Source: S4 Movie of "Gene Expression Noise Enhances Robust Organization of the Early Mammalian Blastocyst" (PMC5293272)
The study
The authors combine computer modelling with imaging of mouse embryos to ask how the early embryo organises its cells into an inner cell mass and a surrounding outer layer, the trophectoderm. For live imaging they use embryos carrying a Cdx2-eGFP fusion knocked into the Cdx2 locus; Cdx2 is a trophectoderm transcription factor.

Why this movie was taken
It accompanies the live fluorescence imaging and shows the embryos by transmitted light only, so the grey levels do not report Cdx2-eGFP. Embryos were isolated at embryonic day 2.5 and imaging started at the morula stage. They were kept in microdroplets of KSOMaa medium under mineral oil at 37°C and 5% CO2, on a confocal microscope with a 63x objective. Single panel, several embryos in one field, no experimental perturbation described. The methods give one z-stack every 15 min and the text mentions 12 to 18 h of continuous imaging; whether each of the 50 frames is one 15 min step is not stated. No clock or scale bar.

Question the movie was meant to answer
How does the external morphology of these embryos change over time under the imaging and culture conditions used?

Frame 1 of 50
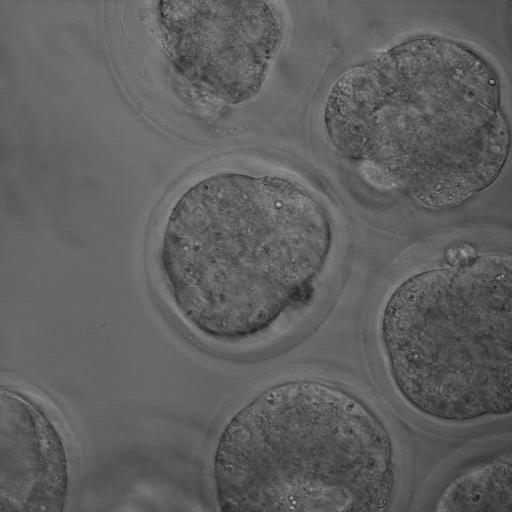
These are mouse embryos around the morula stage, each a ball of blastomeres inside its zona pellucida, the clear glycoprotein coat. In mouse embryos generally, E-cadherin adhesion and actomyosin tension flatten blastomeres against one another (compaction). Outer cells polarise, seal their junctions and keep Cdx2 on as trophectoderm, while enclosed cells become inner cell mass. The trophectoderm then pumps in sodium, water follows, and a blastocoel opens. Transmitted light shows none of the Cdx2-eGFP, so this movie tests whether shape changes proceed through compaction and cavitation under imaging and culture.

Most embryos are already compacted or nearly so: the central one has a smooth outline with only shallow notches, and individual cell borders are hard to trace. Its neighbour toward the upper right is more lobed, with outer cells still bulging, so it is probably less compacted or has rounded cells in division. The small clear bodies in the perivitelline space above the right-edge embryo are probably polar bodies or cell fragments. The darker, blurred knob at the central embryo's lower right could also be a polar body, or the edge of an outer cell lying out of focus. The embryo at the lower left has a smooth, pale interior beside a granular rim, perhaps an early cavity, and a paler patch in the lower central embryo may be another. The angular, dense uppermost embryo fills little of its zona; it may be in poorer condition, or cut off-centre by this focal plane.

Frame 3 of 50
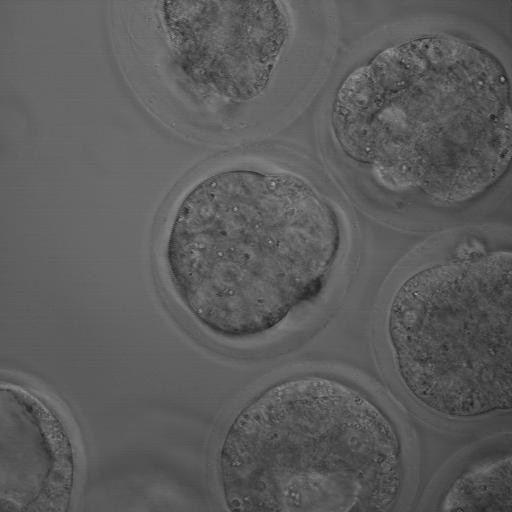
Fluid is probably collecting between cells in the more advanced embryos, while the others hold their compacted form. In the lower-left embryo the smooth, grain-free interior now has a sharper border against a somewhat thinner granular cell rim, which strengthens the reading of an early blastocoel. The pale area in the lower central embryo also has a clearer, rounded edge.

The upper-right embryo gains a pale patch among its cells, faint at first and then distinct. It could be a small fluid pocket, though a slight focus change could also bring an existing gap or a pale cell into view. Its outline still has notches, so cavity formation may be starting before its outer surface is fully smooth. In mouse embryos generally, small fluid pockets form between cells and later merge into one cavity.

The central embryo keeps its overall shape, with no visible cavity. Its bright granules, probably lipid droplets or vesicles, change position, which could reflect movement within cells or a changed focal plane.

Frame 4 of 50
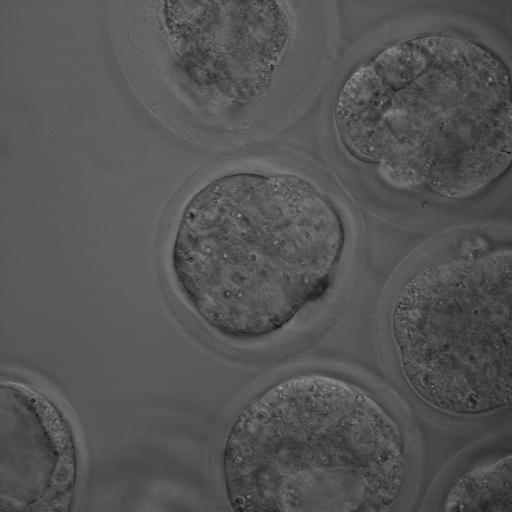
The upper-right embryo is still rearranging its outer cells. One blastomere at its edge now has a distinct rounded border, with a sharp cleft separating it from the cells beneath. It may be loosening its contacts to round up for mitosis, or it may be a cell that has not fully flattened yet, and a small focus shift could also have exposed an existing border. The pale patch beside it has become smaller and less distinct, which weakens my earlier suggestion that a fluid pocket was opening there.

In the lower central embryo, the pale area looks broader and smoother, with fewer granules across it. This fits fluid continuing to collect in a blastocoel, probably driven by ion transport across the sealed outer layer. The lower-left embryo keeps its cavity and thin cell rim.

The central embryo remains compacted, with the same shallow notches and no cavity. All the embryos shift together, so that movement is stage or medium drift.

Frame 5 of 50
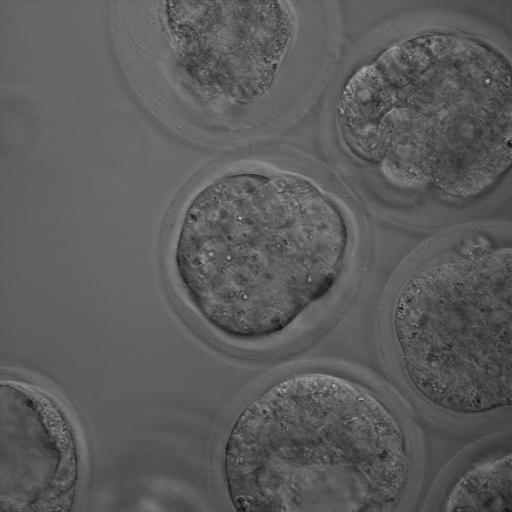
The upper-right embryo's blastomeres are still changing shape or position, and they have not yet settled into a smooth outer layer. A cell beside its lower notch now has a clear, domed border against its neighbours, while the sharp cleft under the upper edge cell has faded. The newly outlined cell could be rounding for mitosis, with its contacts partly loosened, but no division is visible, and a small focal shift could reveal one border while hiding another. The pale patch noted earlier lay where this cell's upper edge now appears, so it was more likely a cell margin or a narrow gap than an opening blastocoel.

The lower central embryo keeps its pale cavity, with a better defined upper boundary but no clear growth. The lower-left embryo also holds its cavity, which suggests that its outer layer is retaining fluid. The central embryo remains compacted without a cavity, so these embryos are developing out of step.

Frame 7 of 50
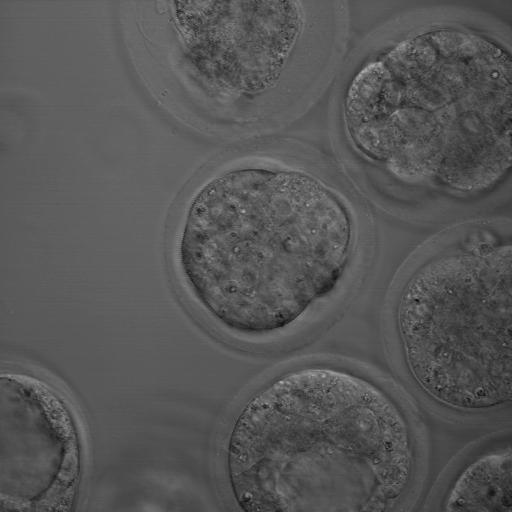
The two cavitated embryos are keeping their fluid, so their outer cells are probably still sealed. In the lower central embryo the blastocoel now has a distinct arched border, with cells bulging in at its sides and a thick mass of cells above. That mass could include the future inner cell mass, but transmitted light cannot show fate. The cavity has grown little, if at all. The lower-left cavity looks rounder, with cells closing its lower side, though drift has brought more of that side into view.

The upper-right embryo still has distinct blastomeres. The domed cell beside its lower notch persists, with its border now traceable deeper between neighbours, and it bulges outward slightly less. It has not divided, which weakens my suggestion of mitotic rounding; flattening or a focal shift fits better.

The central embryo's outline is slightly smoother at its upper-right shoulder, but no cavity has opened. A faint round body beneath that shoulder may be a nucleus.

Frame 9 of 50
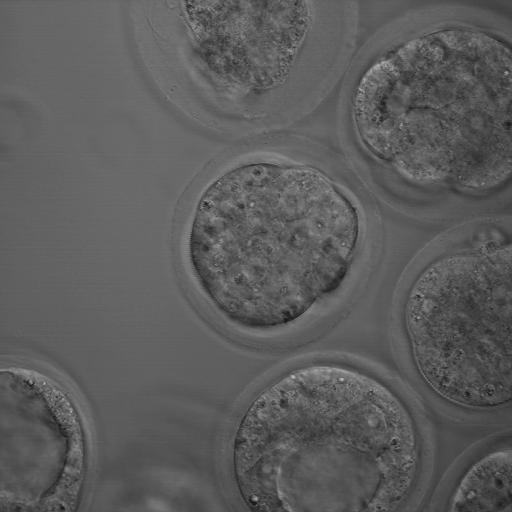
The upper-right embryo is probably compacting further. Its left-hand outer cell bulges less, and the notch above that cell has become shallow, giving a smoother contour on that side. This fits cells spreading along their contacts under E-cadherin adhesion and cortical tension, although a focus change could contribute. A pale, grain-free patch has appeared just inside that cell and persists, next to a sharp cell border. It may be a fluid pocket between cells, but a nucleus or pale cytoplasm remains possible, since an earlier patch here faded.

In the lower central embryo, the blastocoel now has a rounder, crisper border and reaches slightly closer to the thick cell mass above. Slow fluid accumulation pressing the cavity wall outward would explain this, as would a focal plane nearer its equator. The embryo as a whole has not clearly enlarged.

The lower-left cavity persists. The central embryo still has none; its small lower-right bulge is better outlined, so its surface is not fully smooth.

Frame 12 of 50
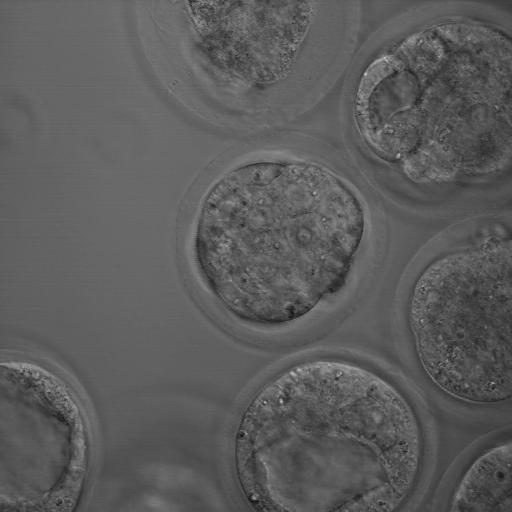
The upper-right embryo is now cavitating. The pale patch beneath its left-hand outer cell has grown steadily into a sharply bordered, grain-free space, and that cell now arches over it as a thin crescent, while a rounded cell borders it below. This persistence and growth favour a fluid pocket over the nucleus or pale cytoplasm I considered earlier. The pocket sits off-centre, against the outer layer, while the embryo's lower outline is still notched, so a smooth outer surface was not required first.

The lower central embryo's blastocoel has widened quickly, by about a third since frame 9 and mainly toward the left, and the cells beside it are pressed into a thinner wall under a broad cell mass. The embryo's outer width hardly changes, so fluid is probably gaining room by flattening and displacing cells before the embryo itself swells; a shifted focal plane could add to this. Ion pumping with water following is the likely driver.

The central embryo still lacks a cavity, and its lower-right bulge persists without clear flattening.

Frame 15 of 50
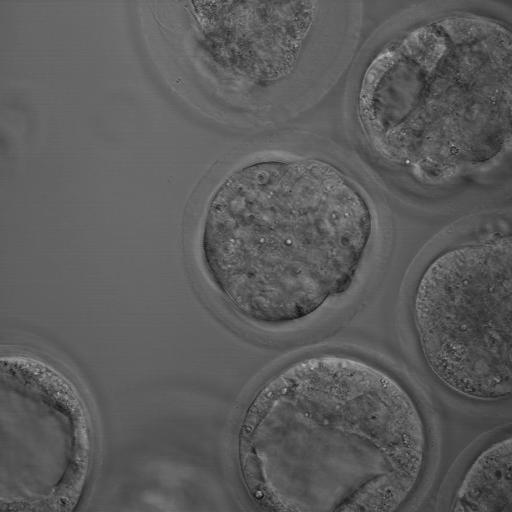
The lower central embryo is becoming asymmetric as its blastocoel expands toward the upper-left shoulder. The cavity now reaches higher between the left outer cells and the thick cell mass, leaving a thin wall on that side and the mass mainly at the upper right. Its outer width has barely changed, so fluid probably still gains room by separating and displacing cells. In mouse blastocysts generally, such eccentric growth leaves the inner cell mass at one pole, although this mass may also include overlying trophectoderm.

In the upper-right embryo, the fluid pocket has lengthened along the outer layer. Its inner border has straightened, and the rounded cell below has become indistinct, while a wedge-shaped cell above is sharply outlined. Fluid may be opening cell contacts lengthwise, though a focal shift could contribute.

The central embryo remains without a cavity, and its lower-right knob is still set off from the outline by a notch, so one part of its surface has not been smoothed by compaction.

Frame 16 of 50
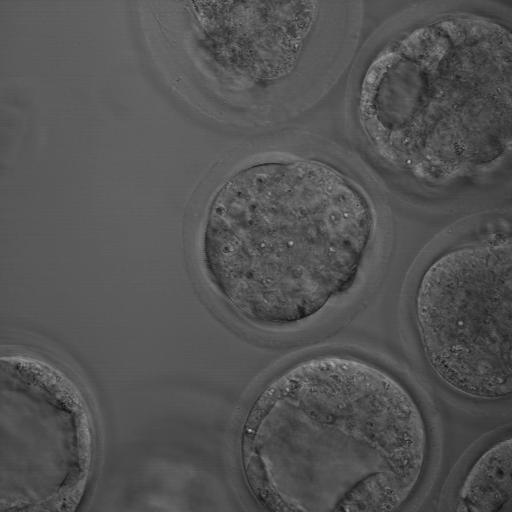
The upper-right embryo's fluid pocket is rounding up rather than continuing to lengthen. Its straight inner border has become convex and its pointed lower end blunt, leaving a compact oval beneath the thin outer cell. Fluid pressure against tensed cell cortices would favour such a shape, but this change came within one frame and internal detail shifted in several embryos, so a new focal plane may explain much of it. This weakens my idea that the pocket was opening lengthwise along cell contacts. The outer layer is still notched below.

In the lower central embryo, a cell on the lower right side of the blastocoel now domes into the cavity, where its edge was nearly straight before. It may be rounding for mitosis or relaxing its spread shape, though a different optical section through it would look similar. The cavity itself is maintained without clear expansion, as is the lower-left one.

The central embryo remains compacted without a cavity; its granules look different, but no lasting gap has formed between its cells.

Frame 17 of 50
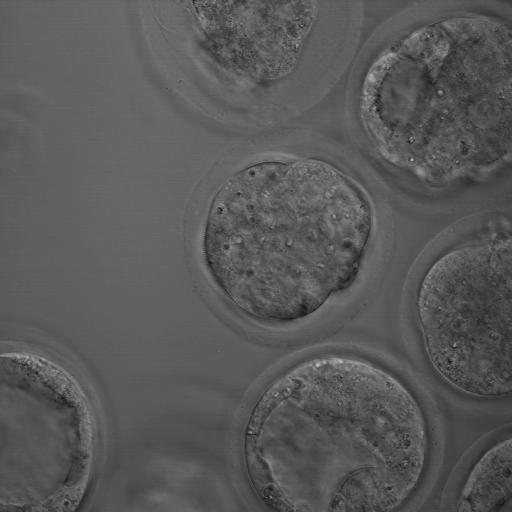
The lower central embryo is keeping its blastocoel while the cell on its lower right bulges further in. The dome is now broader and reaches slightly higher into the fluid than one frame ago, so its appearance was not a one-frame flicker. The cell may be rounding up, or relaxing while its neighbours stay spread, but no cleavage furrow or paired daughters are visible, and a drifting focal plane could widen the same profile. The embryo's outer width is unchanged and its thin left wall is intact, so the outer layer is probably still sealed.

In the upper-right embryo the fluid pocket persists, but its inner border has blurred and a faint ring, probably a nucleus, has come into view deeper in the cell mass. This points to a new optical section, and further weakens the idea that the pocket was actively rounding up.

The lower-left embryo retains its cavity, and the central embryo is still compacted with none.

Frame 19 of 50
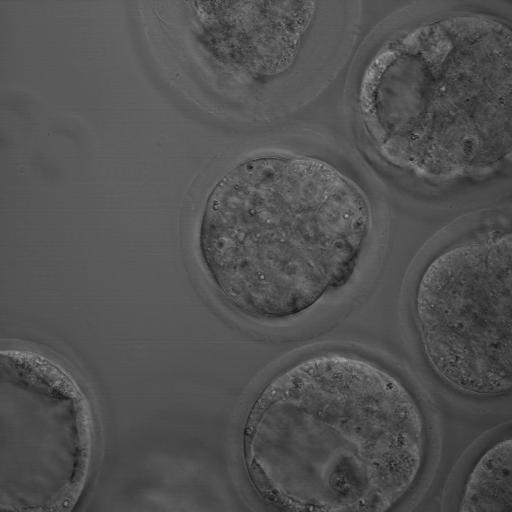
In the lower central embryo, the cell bulging into the blastocoel has drawn its free surface inward. Its broad dome first became a compact, rounded bulge, then a narrower, darker and more granular protrusion, while the fluid opened around it. The cell is probably rounding with reduced contacts to its neighbours, so mitotic rounding is possible, but no furrow or daughters are visible. Its dark, uneven look could also suit a dying cell, or a focal plane catching its tip; all the embryos blur briefly at frame 18. The cavity persists and the left outer wall looks slightly thinner, so the surrounding layer is probably still holding fluid.

The upper-right embryo's pocket has widened modestly beneath its outer cell, consistent with continued fluid accumulation, although its lower surface is still scalloped.

The uppermost embryo keeps its angular, dense form. Its lower-right edge looks slightly more rounded, but no new cleft separates its cells. The central embryo stays uncavitated, with its lower-right knob.

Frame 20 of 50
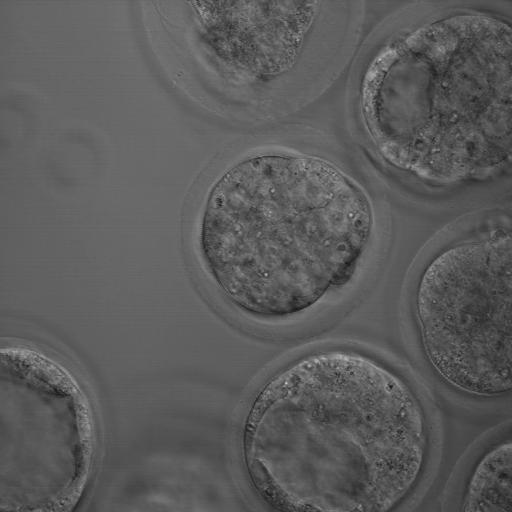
The lower central embryo keeps an open blastocoel, and the cell that had been protruding into it has left this view. Its dark, granular profile is gone within one frame, fluid occupies that place, and the cavity now ends against a smooth, curved border of cells on the right. The cell may have respread along the wall or divided out of plane, but granules and borders changed in several embryos at once, so the new optical section may simply miss it. No daughters or debris support mitosis or death. The cavity's outer wall is unbroken here, with one wedge-shaped cell still thick at its lower left.

The upper-right embryo's pocket persists with a crisper inner border, so it is holding its fluid without clear growth.

The uppermost embryo shows no real change in shape. The central embryo remains uncavitated: a short cell border is now traceable at its upper right, probably from refocusing, and its lower-right knob still stands out from the outline with a clear edge.

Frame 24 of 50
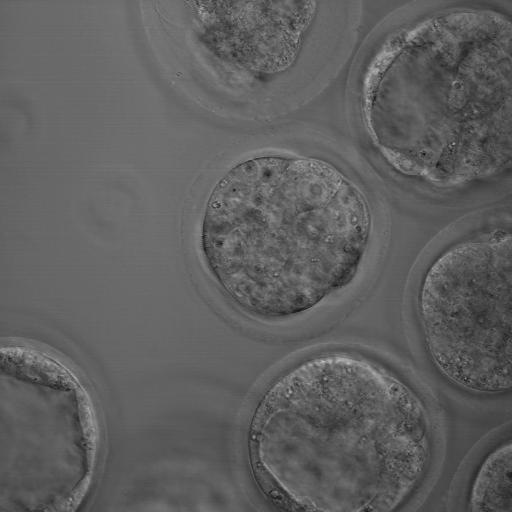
The upper-right embryo is enlarging its blastocoel, and its outer cell is spreading into a squamous-like wall. Over these frames the fluid space widens steadily inward and downward, while the thick crescent over it thins progressively, most at its lower end, where it now tapers to a narrow sheet against the next outer cell. The embryo's outline barely grows, so fluid is probably still gaining room by stretching this cell and displacing inner ones. The sustained direction argues against focus alone, and ion pumping behind sealed junctions probably drives it. The remaining lower notch shows that expansion does not need a smooth surface.

The lower central embryo becomes less smooth on its right shoulder. A cleft opens there between two outer cells from about frame 22, and each bulges outward, the lower one granular and rounded. Their cortices may be tightening or their contacts loosening, perhaps around a division, but no furrow is visible. The cavity is maintained without clear expansion, so any loosening has not let the fluid escape. The lower-left embryo also keeps its cavity, whose inner border is now straighter between sharp corners, consistent with wall cells under tension.

The central embryo still has no cavity. One upper-right cell shows a round nucleus with a probable nucleolus, so that cell is likely in interphase, and the contact with its neighbour is sharply traceable.

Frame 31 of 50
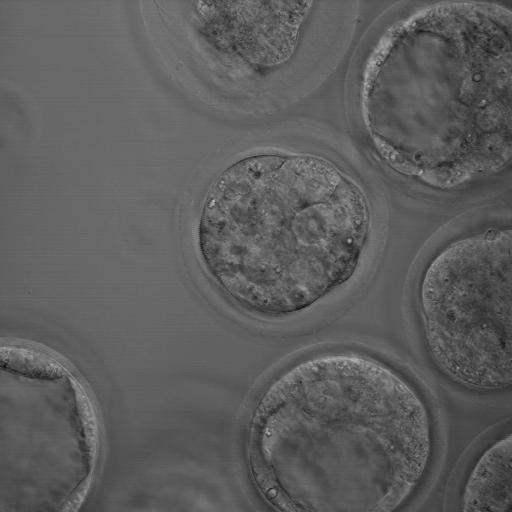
The lower central embryo is remodelling into a rounder blastocyst, with its outer cells flattening into a continuous contour. Two lobes on its right shoulder remain distinct at first, then their notch fills in quickly and stays filled. Meanwhile the blastocoel broadens toward the right, and the thick cells there thin into a wall, leaving a wide cap of cells over the fluid. Fluid pressure stretching the sealed outer layer probably contributes, along with junctional and cortical tension. The cap probably contains the inner cell mass beneath polar trophectoderm, although fate is not visible.

The upper-right embryo's blastocoel extends toward its top, and the embryo itself is now slightly taller, so expansion is beginning to push its outer surface outward as well as displace inner cells. Its lower notch persists.

The central embryo still lacks a cavity. Its upper-right cell contacts are sharper, with one cell doming beneath a curved border, but a changed focal plane could contribute. The lower-left cavity holds.

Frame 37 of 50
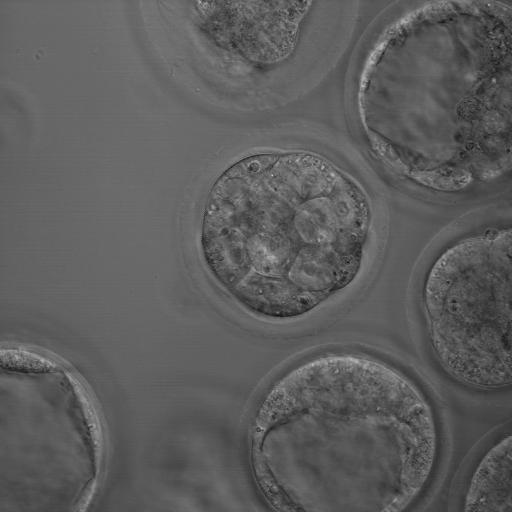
The central embryo is probably beginning to gather fluid between its inner cells. A patch at its lower left brightens steadily from about frame 33 and gains straight, sharp edges, and a thin, pale wedge opens between cells beside it. The slow rise over several frames, while the surrounding cells do not brighten, favours a local change over a flicker. The patch still contains granules, so it is not yet a clear cavity in this section; fluid lying just outside the focal plane, or a pale cell, could look like this. Borders around several rounded inner cells also sharpen.

The two right-hand blastocysts are still gaining fluid, and the expanding blastocoel is reshaping the surrounding cells. In the lower central embryo, the cavity advances gradually toward the cap, whose underside changes from a deep arch to a broad, nearly flat border. Cells at its left corner now taper into a thin crescent, and the embryo is slightly wider, so pressure is probably compressing the cap as well as stretching the wall. In the upper-right embryo, the cavity widens toward the cell mass while its outer wall thins, and a round body appears at the cavity edge from about frame 34. A cell beside the lower notch lies flattened as a lens, consistent with spreading under tension.

The lower-left cavity is maintained, so these embryos remain out of step under the same culture conditions.

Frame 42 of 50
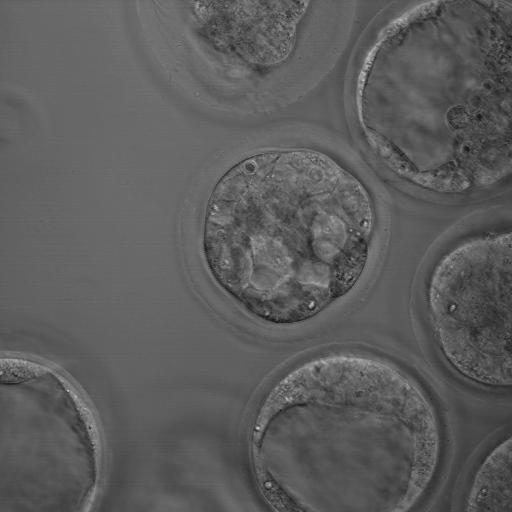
The central embryo is probably starting to cavitate. The pale areas among its inner cells persist and become more angular. The lower-left one, bright and granular at first, loses part of its grain and its extra brightness as it becomes a sharp-edged polygon, with a second to its right and a smaller one beneath. Fluid held between adherent cells would take such shapes, and the embryo is slightly taller, with a shallower notch on its right side. Several pockets before one cavity would fit separate fluid accumulation and later merging, but pale cells or a shifted section remain possible; the right-hand patch occupies what looked like a rounded cell.

In the lower central embryo, the blastocoel reaches further right, where bulging cells flatten into a smoother wall, and the cap's underside forms a continuous arch, consistent with sustained fluid pressure.

The upper-right embryo stays cavitated. Round bodies sharpen along its cell mass, the largest at the cavity edge; they may be vesicles or fragments of dying cells. The lower-left cavity holds.

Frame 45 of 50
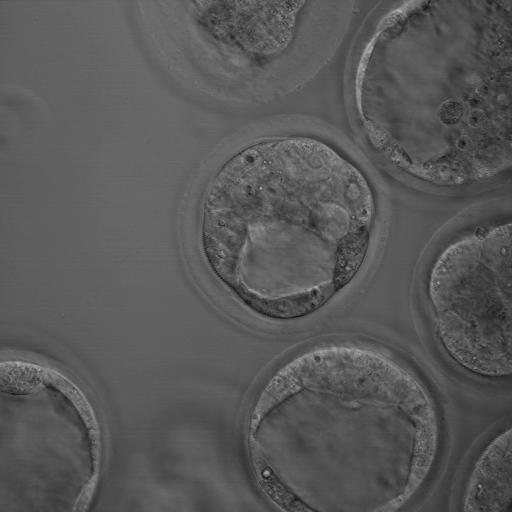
The central embryo is now cavitating, and it does so by joining separate fluid spaces. The lower-left polygon and its smaller right-hand neighbour first widen toward each other as the cells between them withdraw. The dividing border then disappears, and the single angular space becomes broader and smoother-walled. This persistent sequence supports fluid pockets over the pale cells I also considered. Ion-driven water flow probably pries cell contacts apart until they give way, and cortical tension then rounds the merged space. The outer cells beneath flatten into a crescent, with most cells gathered on the opposite side. The embryo is only slightly taller, so fluid again gains room mainly by displacing cells.

The oval on the right stays separate and becomes smaller and rounder. It could be a pocket losing fluid to the main cavity, as described in other mouse embryos, or a vacuole or pale cell in a shifted section.

The lower central blastocoel gains straighter walls and sharper corners, consistent with wall cells under tension. The right-edge embryo shows clearer cell borders but still no cavity.

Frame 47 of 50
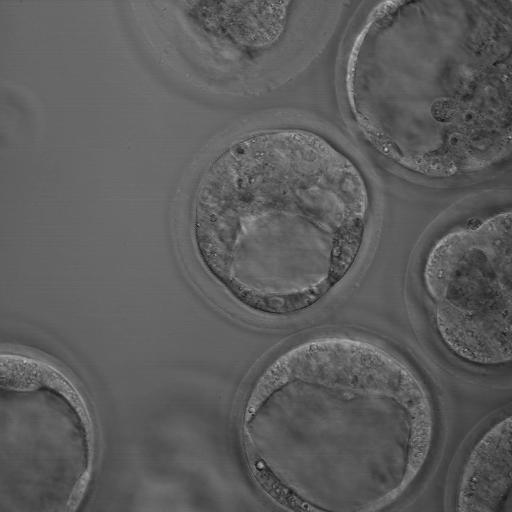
The right-edge embryo is changing shape fastest: its outer blastomeres bulge more separately while a dark region opens between them. The region first appears as a sharp-cornered polygon, then its upper end becomes rounded, and the notches at the side and top of the embryo deepen. Weaker cell contacts or rising cortical tension could round the lobes, as could mitotic entry, but no division is visible. The polygon may be an early fluid space wedged between contacts. Its granular look also fits an enclosed cell brought into focus, and all the embryos are shifting at this point, so cavitation is unproven here.

The central embryo keeps filling its merged cavity, which grows by about a fifth in section over these two frames, mostly toward the cell mass, while its upper border becomes a smoother arch. The embryo is only slightly taller, so the fluid is probably pushing the inner cells back; a shifted section could add to this. The pale oval beside it extends toward the cell mass and remains divided from the cavity by a thin border, so my suggestion that it was draining is not supported.

The more advanced blastocysts retain their cavities, so their outer layers are probably still sealed.

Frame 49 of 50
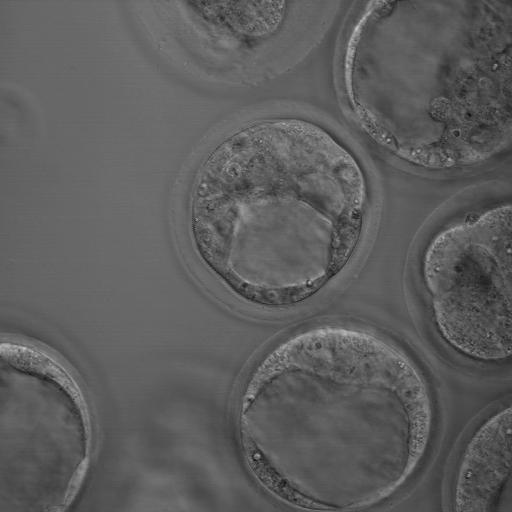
The central embryo is probably still adding fluid to its merged blastocoel. The cavity extends modestly toward the cell mass while the embryo's outer size barely changes, so room again comes mainly from displacing cells. The granular outer cell on its right is slightly narrower, which fits stretching under pressure. The pale oval stays separated by a straighter, sharper border. If it is a fluid pocket, that contact has not yet given way.

The right-edge embryo's dark polygon persists for one frame, then blurs and loses its edges as the side notch becomes shallower. This weakens my suggestions of an early fluid space and loosening contacts; an enclosed cell passing through focus fits better, and this embryo remains without a clear cavity.

In the lower-left blastocyst, the thick inner bulge of the upper wall becomes a smoother, tapering crescent, perhaps a cell spreading under tension or a new section through it. The lower central and upper-right blastocysts stay inflated, consistent with sealed outer layers.

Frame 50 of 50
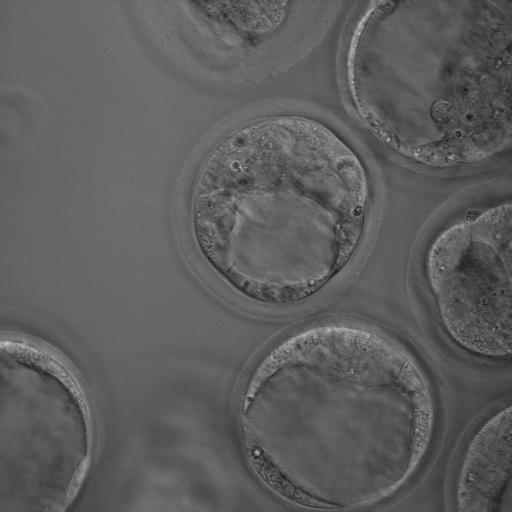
The embryos end the movie still out of step. The central, lower central, lower-left and upper-right embryos all hold blastocoels, so their outer layers are probably still sealed and retaining fluid. In the central embryo, the cavity reaches slightly further toward the right and the wall cell there tapers to a thinner lower end, consistent with stretching under pressure. The border with the pale oval has lost its crisp edge, but the oval has not clearly joined the cavity; a shifted focal plane could explain the blur.

The right-edge embryo's dark region is sharply bounded again, with a thin cell contact rising from its apex toward the upper notch. Its return means my last note leaned too firmly on an enclosed cell: a fluid wedge between contacts remains possible, though its granular interior still favours a cell.

Overall, the upper-right and central embryos opened their first visible cavities during the movie and the lower-left and lower central ones kept or enlarged theirs, so imaging and culture permitted cavitation. The right-edge and uppermost embryos formed no clear cavity in view. Transmitted light leaves lineage identity untested.

